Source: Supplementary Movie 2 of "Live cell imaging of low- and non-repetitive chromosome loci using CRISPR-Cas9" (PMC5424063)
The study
The authors modify the guide RNAs (sgRNAs) of catalytically inactive Cas9 (dCas9) to label chosen DNA sites with fluorescent proteins in living human cells, and test how well different sites, guide designs and delivery methods work.

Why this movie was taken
It is part of a comparison of ways to deliver the sgRNA. Living U2OS (human osteosarcoma) cells that stably express dCas9-GFP were transduced with a lentivirus carrying an sgRNA against an 84-repeat sequence in the MUC4 gene. The single grey channel is GFP; it reports dCas9, whether bound to DNA or free. Imaging is by HiLo microscopy (inclined, thin-layer laser illumination). There is one panel. The operator moved to different fields of view by hand during filming, so cells enter and leave the frame because the field changes. The printed clock runs from 0 to 46 s over 155 frames (about 0.3 s per frame). Scale bar 9.6 µm.

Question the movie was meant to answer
After lentiviral delivery of this sgRNA, how is dCas9-GFP distributed in the cells, and how does this vary from cell to cell?

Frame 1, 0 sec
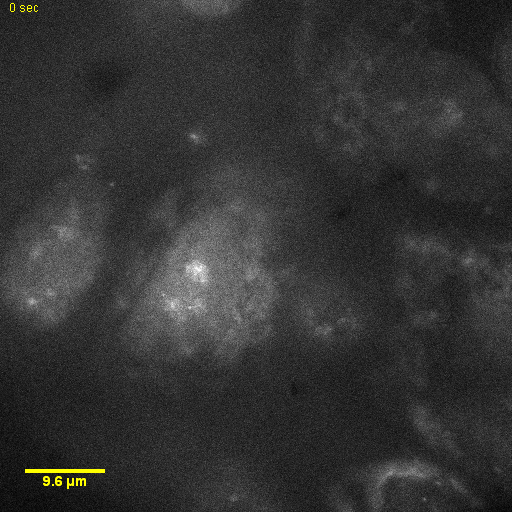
In these U2OS cells, dCas9-GFP searches the genome for a sequence specified by its guide RNA. The lentivirus inserts an sgRNA cassette into the host genome. The transcribed guide loads into dCas9, and the complex binds where a PAM and matching DNA coincide, without cutting. Because MUC4 carries about 84 copies of the target, many dCas9-GFP molecules should gather at each allele and form a diffraction-limited spot above the unbound pool. The test is whether each cell makes enough guide, relative to its dCas9-GFP, for that spot to stand out. In other work, dCas9-GFP lacking guide tends to collect in nucleoli, so nucleolar signal is a useful sign of surplus protein.

Now the central cell holds much of its dCas9-GFP as a nuclear haze, with irregular patches, the brightest 2 to 3 µm across, too large for a single locus and probably nucleoli. Two much smaller, sharper points beside the lower patches are candidate MUC4 loci, though one frame cannot establish their identity. The neighbouring nucleus shows haze and blurrier foci, while other cells are dim. One cell has a dark, probably nuclear, interior rimmed by brighter, likely perinuclear signal, which may be cytoplasmic dCas9-GFP or autofluorescence. Distribution already differs from cell to cell.

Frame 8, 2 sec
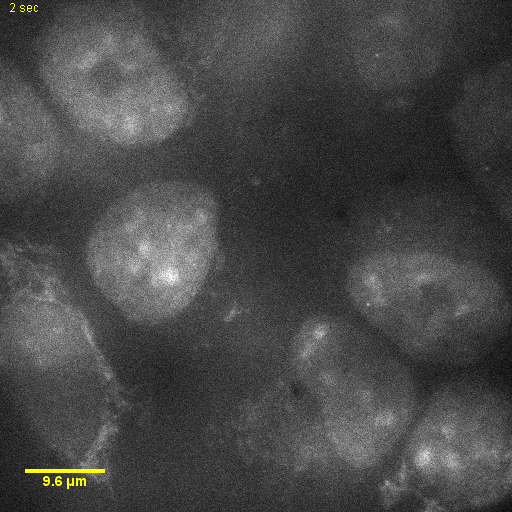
These cells divide their dCas9-GFP differently between nucleoplasm, nucleolus-like bodies and possible target sites; because the operator moved the field, these are differences between cells, not redistribution over two seconds. Most nuclei now in view hold a diffuse pool plus micrometre-scale patches, the probable nucleolar surplus. The round dark zones that seem to lie inside two nuclei say little about nucleoli: the one in the upper nucleus coincides with a shadow that has kept its place in the view since the start while different cells passed under it, and the other may be the same kind of optical shadow.

Sharp single points stand out in only a few nuclei, including two dim ones, and are candidate MUC4 alleles. A low unbound background would make a locus easier to see; nuclei without a point may lack enough guide, or their loci may lie outside the thin illuminated layer.

One cell carries a fine cytoplasmic network around its nucleus, so the perinuclear rim noted earlier is probably organelle signal, such as mitochondrial autofluorescence or dCas9-GFP associated with the ER.

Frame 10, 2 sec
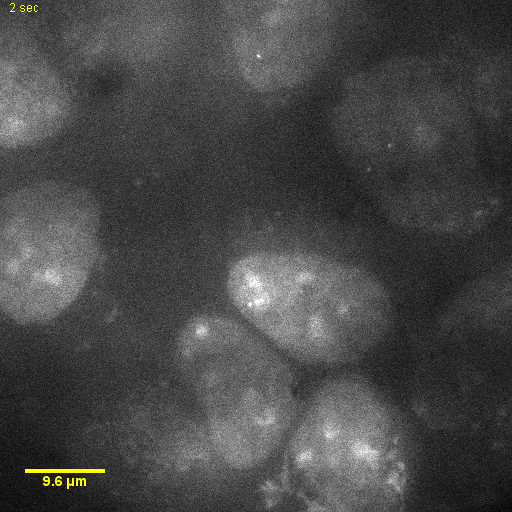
These cells are holding dCas9-GFP at fixed points in their nuclei, as expected if it is bound to the repeats. The operator shifted the field again, but the same nuclei can be followed. The point in the uppermost nucleus and the one beside the bright patches of the central nucleus both keep their places, so they are not camera noise. One very dim nucleus, previously cut off, now shows two points a few micrometres apart, plausibly two MUC4 alleles. Its haze is low, from little unbound dCas9-GFP or from poor illumination, so even faint loci are visible.

In the central nucleus the patches look brighter and one appears lower down. Such a broad change in a fraction of a second is probably a shift in focus or illumination, not protein moving. Most of the dark zone has been left behind in the view as the nucleus moved about 14 µm, so it was largely an optical shadow rather than a nucleolus that dCas9-GFP avoids; only a small dark gap beside one patch travels with the nucleus.

The uppermost nucleus, counted as dim earlier, also brightened, so apparent brightness is an unreliable guide to how much dCas9-GFP a cell has.

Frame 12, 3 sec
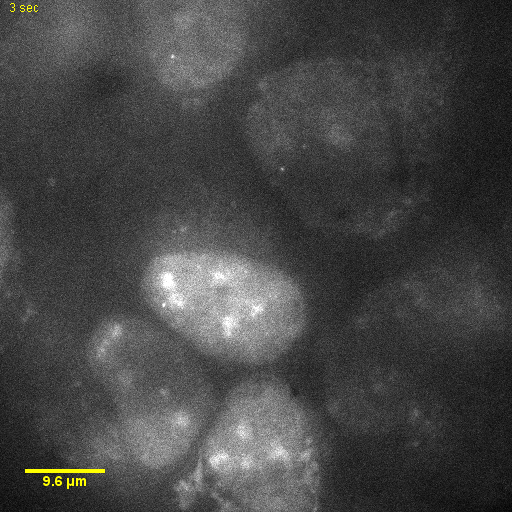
These nuclei are keeping dCas9-GFP in a stable arrangement, and what changes is mostly which depth is visible. The operator moved the field by about 10 µm, yet the sharp points in the uppermost, central and very dim nuclei each hold their place in their own nucleus to within roughly 0.1 µm. Such small movement in under a second fits dCas9-GFP on chromatin, which in other work jiggles locally over these times, but a bound off-target site would behave the same way.

In the dim nucleus, the two points, nearly 4 µm apart, change in opposite directions: one fades while the other brightens. Uneven illumination alone would hardly do that over such a distance, so the two candidate alleles probably lie at different depths. One allele could therefore be missed in any single plane, making a spot count a minimum.

The nucleolus-like patches of the central nucleus brighten in place, and a round patch at the neighbour's pole now appears elongated, probably another section through the same body.

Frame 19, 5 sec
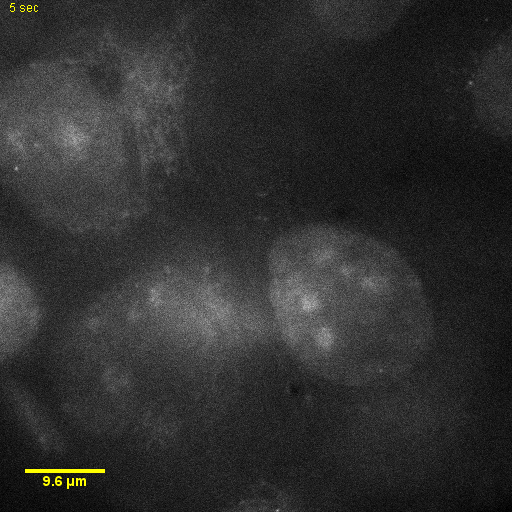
These cells keep dCas9-GFP on chromatin while the visible plane changes. Before the operator moved about 30 µm, the point and nearby patches at one end of the central nucleus faded together as patches elsewhere in it brightened. That suggests changing focus or illumination rather than release from MUC4, since in other work matched dCas9 stays bound for minutes or longer.

The very dim nucleus carried one point through the move, in the same place relative to its nucleolus-like patch; its partner is no longer clear. Its haze and patch are now about one and a half times brighter, too fast for new protein, so much of its earlier dimness was poor illumination rather than a lack of dCas9-GFP. Its cytoplasmic network now resolves into strands, probably mitochondria or ER.

The newly entered nucleus holds moderate haze, several nucleolus-like patches and one small point near its edge, a candidate allele. Another point lies at or just outside a dim nucleus, so sharpness alone does not identify MUC4.

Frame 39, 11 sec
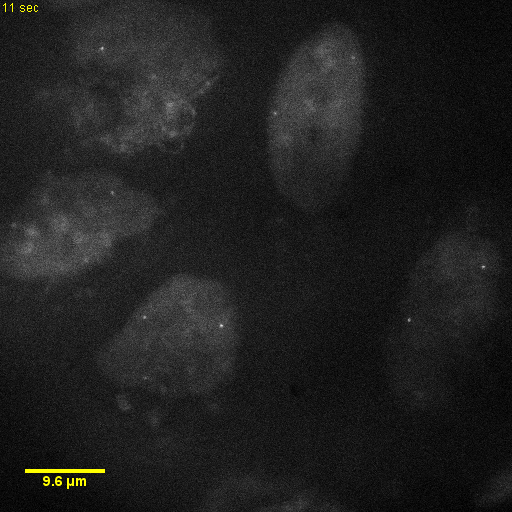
The cells now in view show the clearest target labelling so far: most nuclei concentrate dCas9-GFP into one or two sharp points over a dim unbound pool. The operator crossed several fields, so these are different cells, not cells that improved. Three nuclei each carry a prominent pair of points 9 to 12 µm apart, as expected for MUC4 alleles on separate chromosomes. DNA FISH counts three copies of the locus in U2OS, and dCas9 can mark three spots per nucleus (PMC8567686), so a pair probably leaves one allele out of plane or unlabelled. These cells probably make enough guide for their modest dCas9-GFP supply, whereas the brighter, patch-rich nuclei passed on the way showed few clear points, suggesting surplus protein.

One paired nucleus also has a fainter third point near its edge, which fits the third copy, though off-target binding is not excluded. Its points kept their spacing as one sharpened and a nucleolus-like patch faded, consistent with a focus change, so weak nucleolar signal in one plane does not prove little surplus.

Another nucleus combines several patches with one point, and a neighbouring cell has a cytoplasmic network with ring-like structures, possibly vesicles. Once the field settled, the points held still for about a second.

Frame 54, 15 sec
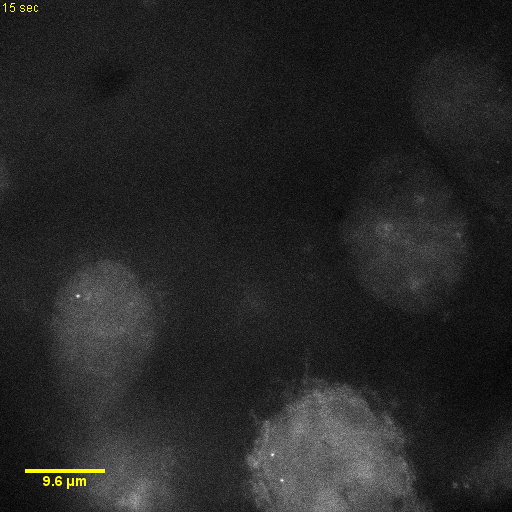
The newly viewed U2OS cells vary in how much dCas9-GFP stays unbound, but several still concentrate some at candidate MUC4 loci. The brightest holds two sharp points about 3 µm apart over strong haze, without obvious nucleolar patches. Its signal reaches a ragged margin with a thin projection several micrometres long, so it may be a rounded or poorly spread cell with filopodia or retraction fibres. Because no nuclear boundary separates the points from that nearby margin, they could be loci or peripheral cytoplasmic puncta. Entry into mitosis is possible, but no condensed chromosomes are evident.

A neighbour keeps one bright point while a faint second, about 6.5 µm away, sinks to the edge of detection. In cells passed on the way, some points appeared as others vanished while a cytoplasmic network sharpened, again favouring depth over unbinding. One of those nuclei had a round body about 3 µm wide beside it, possibly a micronucleus. Another nucleus now combines nucleolus-like patches with a small point near its edge, so surplus protein and target binding probably coexist.

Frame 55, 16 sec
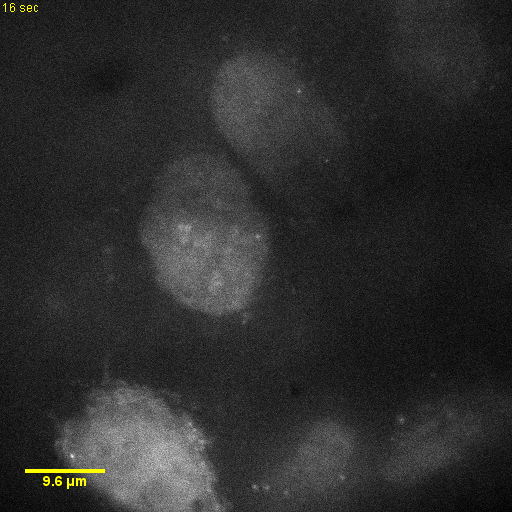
These cells keep dCas9-GFP in the same places while the operator moves about 24 µm. In the patch-rich nucleus the nucleolus-like bodies and the small point near its edge hold their relative positions, but the whole nucleus brightens, probably because it moved into stronger illumination rather than gained protein.

The neighbouring nucleus shows its edge point more clearly, and a second, about 9 µm away, has come in from beyond the edge of the field, plausibly another MUC4 allele. A faint point seen there moments ago, about 8.5 µm from the edge point, is now barely detectable; the new one lies over 3 µm from its place, too far for chromatin to travel, so they are different objects.

The bright cell keeps one point and its thin projection; the scale label covers where the other point should be. With the ragged margin so close and no nuclear boundary visible, that point could still be cytoplasmic.

Two persistent puncta outside a newly entered dim nucleus are probably cytoplasmic, perhaps vesicles or aggregates.

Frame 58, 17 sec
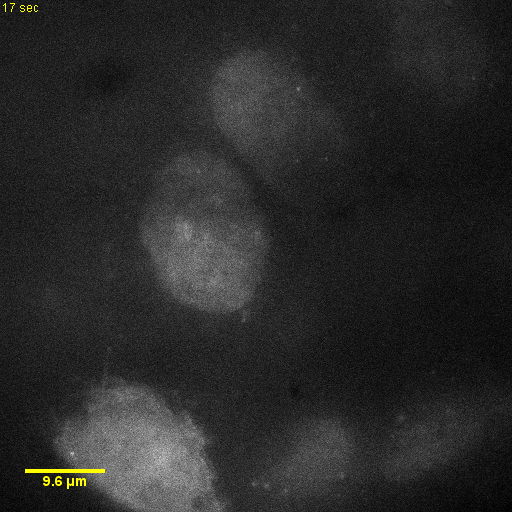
These cells are probably keeping dCas9-GFP where it was while the focal plane slips by a small amount. Everything drifts together by only about 0.3 µm, so the same nuclei can be compared directly. In the patch-rich nucleus, the lower nucleolus-like body and the edge point fade into the haze, while the upper body remains. The neighbouring nucleus keeps its edge point and the second about 9 µm away, and a third faint point shows again about 3.5 µm from the second. Bleaching would dim the field but not reveal a point, and target release would not blur nucleolar bodies at the same moment.

The third point is probably the one that had become barely detectable, now back in the illuminated layer; three points match the three MUC4 copies counted in U2OS by DNA FISH (PMC8567686), but an off-target site stays possible.

In the bright cell, the sharp point dims as the ragged margin and its puncta soften. It may therefore lie at a similar depth to these peripheral structures, which further weakens its claim to be a locus.

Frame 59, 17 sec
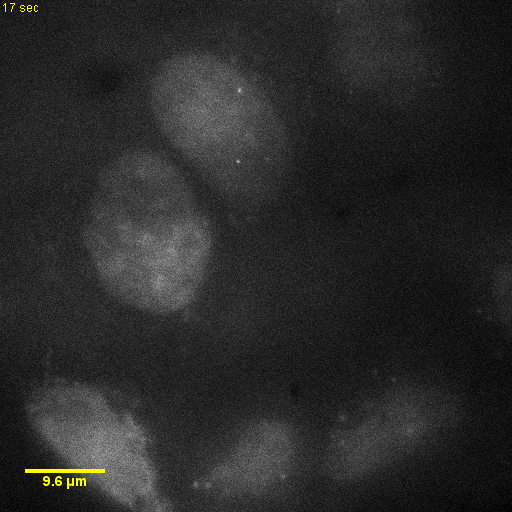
These U2OS nuclei keep dCas9-GFP at the same sites while the operator slides the field about 7 µm. In the upper nucleus all three points move with the cell and keep their spacing, as expected for protein on chromatin, but their ranking has changed. The point that had only just reappeared, 8.5 µm from the edge point, is now sharp and more than three times stronger, while the former second point, only 3.5 µm from it, stays faint. The edge point and haze brighten less, so stronger illumination contributes but cannot explain the difference; the points probably lie at different depths. The three remain MUC4 candidates, and a count of two in one plane would have picked different pairs at different moments.

In the patch-rich nucleus the lower nucleolus-like body returns as the upper one fades, supporting a focus change rather than exchange of protein between them. Its edge point is not clear.

The bright cell seems narrower and its point is not visible, but that flank now falls in the poorly lit field edge, so neither retraction nor unbinding can be inferred. The puncta beside the dim nucleus persist, consistent with cytoplasmic bodies.

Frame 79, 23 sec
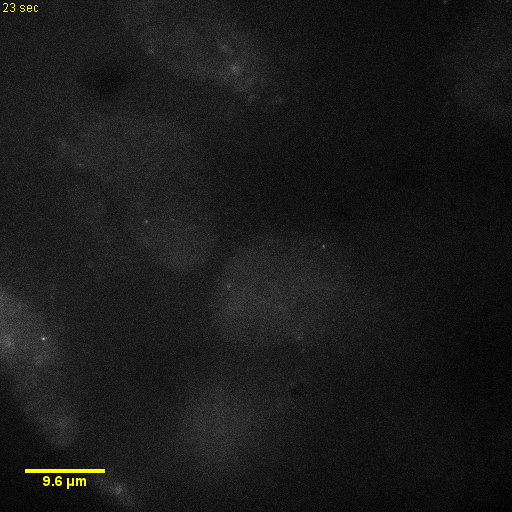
These newly viewed U2OS cells show that dCas9-GFP can form sharp foci in both dim and patch-rich nuclei; the operator has changed the field, so the overall dimness is not a loss of protein. An elongated, two-lobed body, perhaps a lobed nucleus or two overlapping nuclei, combines nucleolus-like patches with one bright edge point. That point briefly blurs, then sharpens in the same place, while the haze has no matching dip and recovery. Refocusing explains this better than release and rebinding.

A very dim nucleus keeps one point as another, about 3 µm away, fades. Its neighbour shows two points about 12 µm apart, plausible MUC4 alleles. The haze and the surrounding background both weaken by about a third over the last two seconds while some points sharpen; bleaching may contribute, but focus must also change.

Puncta just outside the patch-rich nuclei are probably cytoplasmic. Before the field changed, the earlier nucleus's three points were briefly visible together: the faintest rose close to its neighbour's strength and sank again, as a small change in depth would do.

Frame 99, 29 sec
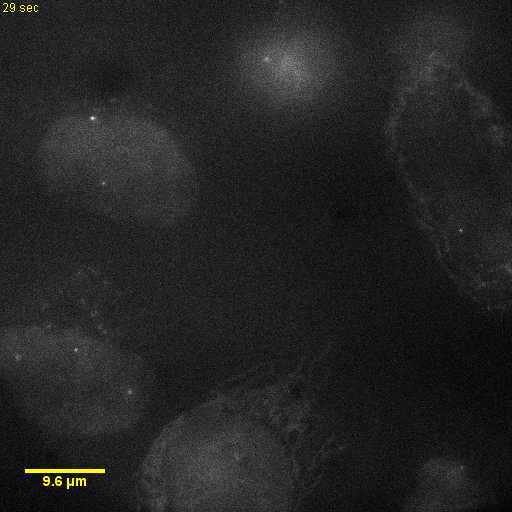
In these newly viewed U2OS cells, dCas9-GFP gathers at up to three candidate MUC4 sites per nucleus over a smooth unbound pool. One nucleus, followed across several field moves, first shows two points about 7 µm apart. A third then appears about 8 µm from the nearer one while that pair keeps its spacing, so a new depth probably came into the illuminated layer. Three fits the number of MUC4 copies counted in U2OS by DNA FISH (PMC8567686).

In the nucleus above it, a broad patch at the edge sharpens into a point, still 8 µm from its partner, as neighbouring cytoplasmic puncta fade. Some smaller patches I called nucleolus-like may therefore be defocused foci. This edge point could still be perinuclear.

A cell with a dark nucleus and bright perinuclear network carries one internal point. The network may be autofluorescence or dCas9-GFP left outside the nucleus; other work found dCas9-GFP background in the cytoplasm as well as the nucleus (PMC10831063), so its source stays open. Another network-rich cell has strong nuclear haze but no clear focus. For the final second, the points hold still.

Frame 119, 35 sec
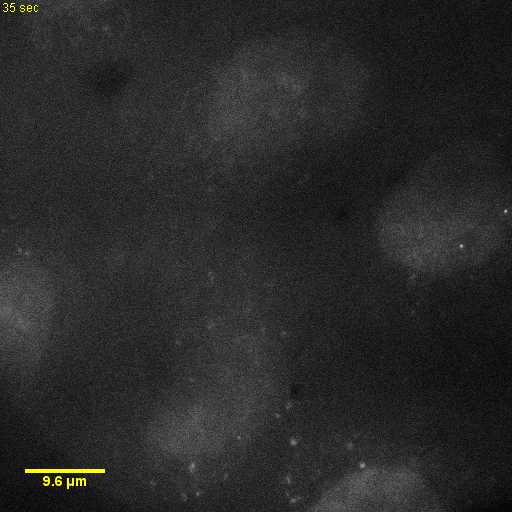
The newly viewed U2OS cells keep much of their nuclear dCas9-GFP as diffuse haze, with few clear target foci, probably because guide is limiting or loci lie outside the illuminated layer. The best exception is a nucleus with two sharp points about 6.5 µm apart, one inside and one at its margin, plausible MUC4 alleles. The lower nuclei are accompanied by many puncta of uneven size, mostly outside the haze, probably vesicles or aggregates; one touching a nucleus shows how easily these could be miscounted.

During the field moves, the dark-nucleus cell kept its internal point in place while its network brightened. Another nucleus showed a bright band where it seemed to meet a dimmer one, perhaps overlap or a fold.

The round dark patch that crossed one nucleus on the way stays fixed in the view as cells pass beneath, so it is an optical shadow and not a region that dCas9-GFP avoids.

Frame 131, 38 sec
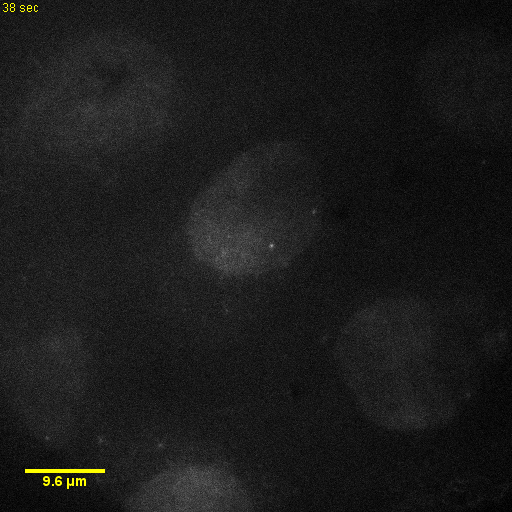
The nucleus with two points keeps its dCas9-GFP at the same two sites while the operator moves the field about 23 µm. The points stay roughly 6.5 µm apart, as expected for chromatin-bound protein. With the whole nucleus visible, one is clearly internal and remains a good MUC4 candidate; the other sits on the nuclear boundary, so it could be a peripheral allele or a perinuclear punctum. About a second before the end both vanish for a single frame, the internal one spreading into a blur, while a different point sharpens about 7 µm from it inside the same nucleus; then the first two return to their places and the new one is lost. Unbinding and rebinding would not do this in 0.3 s at several sites at once, so the focal plane probably jumped to a depth holding a third candidate locus. The haze meanwhile falls steadily, as bleaching would make it.

The upper nucleus first resolves several nucleolus-like patches, then loses them within a second or so, so haze in one plane can hide a nucleolar pool. A dark zone now lies inside this nucleus exactly where the field's fixed shadow was, supporting the optical explanation.

A newly entered nucleus shows an internal point and another about 13 µm away at its edge. Both drop out in the same single frame, return, and are barely visible at the end. One plane again undercounts candidate loci.

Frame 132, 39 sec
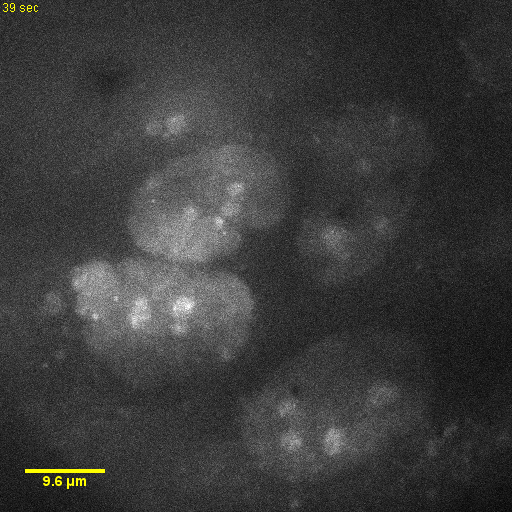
These U2OS cells send much of their dCas9-GFP to nucleolus-like bodies, the pattern expected when protein exceeds available guide. The operator has reached a new field, so this is cell-to-cell variation, not a change since 38 s. Almost every nucleus carries several patches about 1 to 3 µm across. Background outside the nuclei is also higher, so their brightness cannot be read simply as more protein.

Target binding probably coexists with this surplus in two cells. The notched upper nucleus has two small points about 9 µm apart, plausible MUC4 alleles, although one lies beside a compact patch. The lower, brighter nucleus has two points about 3.5 µm apart in or beside a side lobe, which could be a nuclear bleb or an overlapping nucleus; a faint body of about 2 µm outside it may be a micronucleus.

The dimmer neighbours show patches without convincing points, so their guide may be limiting or their loci out of plane.

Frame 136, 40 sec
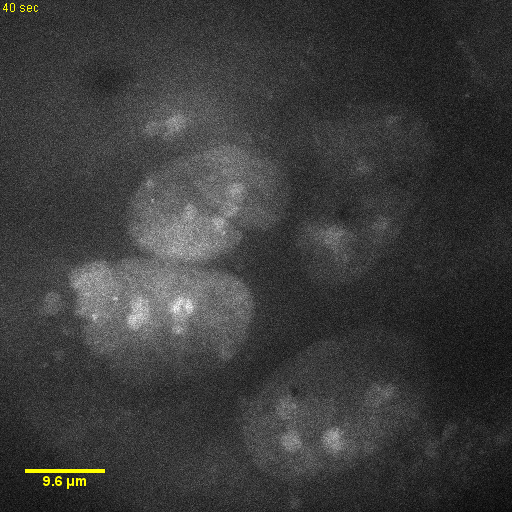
These cells hold dCas9-GFP in the same two kinds of place, nucleolus-like bodies and small foci, and this time the field stays nearly still, so persistence can be judged directly. The notched upper nucleus keeps its two points about 9 µm apart. The one beside the compact patch sharpens briefly and then weakens as that patch softens, which fits a small slip in focus better than release from the target. The lower nucleus keeps both points near its side lobe. Holding still for a second suggests anchoring, probably to chromatin, but cannot show that the sequence is MUC4.

The brightest nucleolus-like body in the lower nucleus now has a horseshoe form around a dimmer centre. Nucleoli have internal compartments, so dCas9-GFP may favour some over others; a slightly different optical section probably reveals this rather than protein moving. The dimmer neighbours still show patches without convincing points, so guide shortage remains possible but unproven.

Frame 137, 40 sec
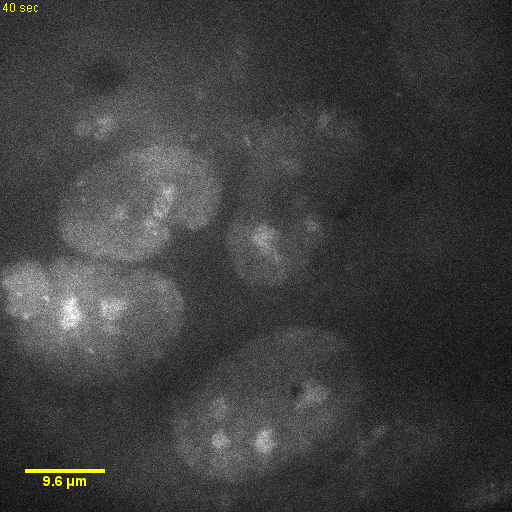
These cells keep dCas9-GFP in the same nucleolus-like bodies and foci while the operator slides the field about 8 µm. In the brighter lower nucleus, the two points near the side lobe move with the cell and stay about 3.4 µm apart, so they are anchored. The lobe now has a rounder, clearer outline, and the points lie at its margin. They could be alleles in a nuclear bleb, but if the lobe is an overlapping nucleus or a separate body, it is unclear which nucleus they belong to.

The horseshoe body there has lost its form and dimmed as its neighbour, about 5 µm away, brightened. These opposite changes suggest bodies at different depths rather than protein exchange, and a new faint point below them fits a shift in plane.

In the notched nucleus, the patches along the notch resolve into an elongated, partly hollow chain, while its far point nearly vanishes, probably out of focus. The dimmer lower nucleus keeps its patches but still shows no convincing point.

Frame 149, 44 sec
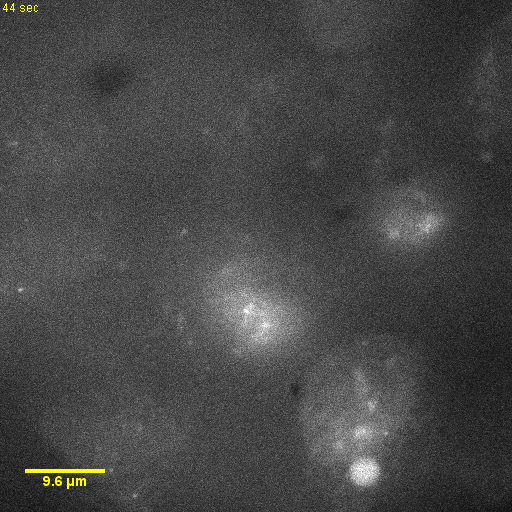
Cells in this newly reached field split dCas9-GFP very unevenly; the operator crossed a dim stretch, so the patch-rich nuclei left view rather than faded. One very dim cell carries two sharp points about 8.4 µm apart that keep their spacing as the field moves, the upper now faint. They are plausible MUC4 alleles over little unbound protein, though the nuclear edge is too faint to place them securely.

The bright central cell shows small puncta within irregular patches and strong haze. These sharpened as it moved about 10 µm toward better illumination, probably helped by focus. With no clear nuclear boundary, they could be nucleolar detail, loci or cytoplasmic bodies.

The nucleus beside it combines a chain of nucleolus-like patches with a small point near one side. At its edge sits a smooth, round body about 3.5 µm across, much brighter than the nucleus and far too large for a locus. It may be a micronucleus, an apoptotic fragment or fluorescent debris; without a DNA stain, these cannot be separated.

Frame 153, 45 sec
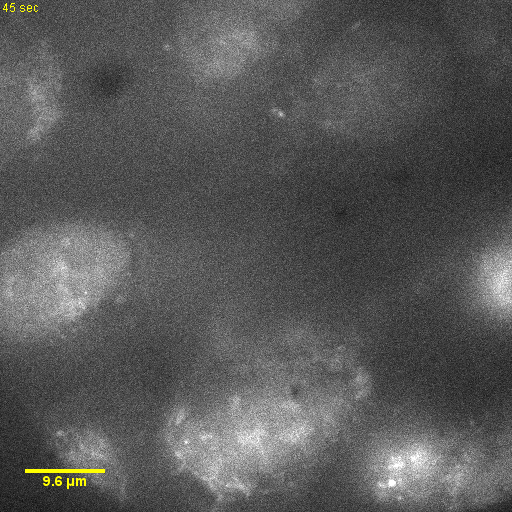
The newly viewed U2OS cells keep much of their dCas9-GFP unbound or in nucleolus-like bodies, with only a few candidate MUC4 foci. The operator moved the field by about 65 µm, so the varied brightness again reflects different cells and illumination. The nucleus now cut off at the edge carries strong haze, several patches and one small point beside them. That point sharpened and then weakened as the cell crossed the field, yet held its place, as a chromatin-bound focus would. A punctum just outside its margin, clear a moment ago, has also weakened and is probably cytoplasmic.

The broad lower cell also keeps one point. Its signal reaches a ragged margin with short projections, as in a cell edge, so the point could be cytoplasmic.

Its neighbour's conspicuous punctum, only slightly elongated and about 0.65 µm long, is now faint, but that cell has reached the poorly lit corner and may also be out of focus, so this is no evidence of unbinding. A close pair about 1 µm apart travels together just outside a dim nucleus. Replicated sister loci can look like this, but the location favours cytoplasmic puncta.

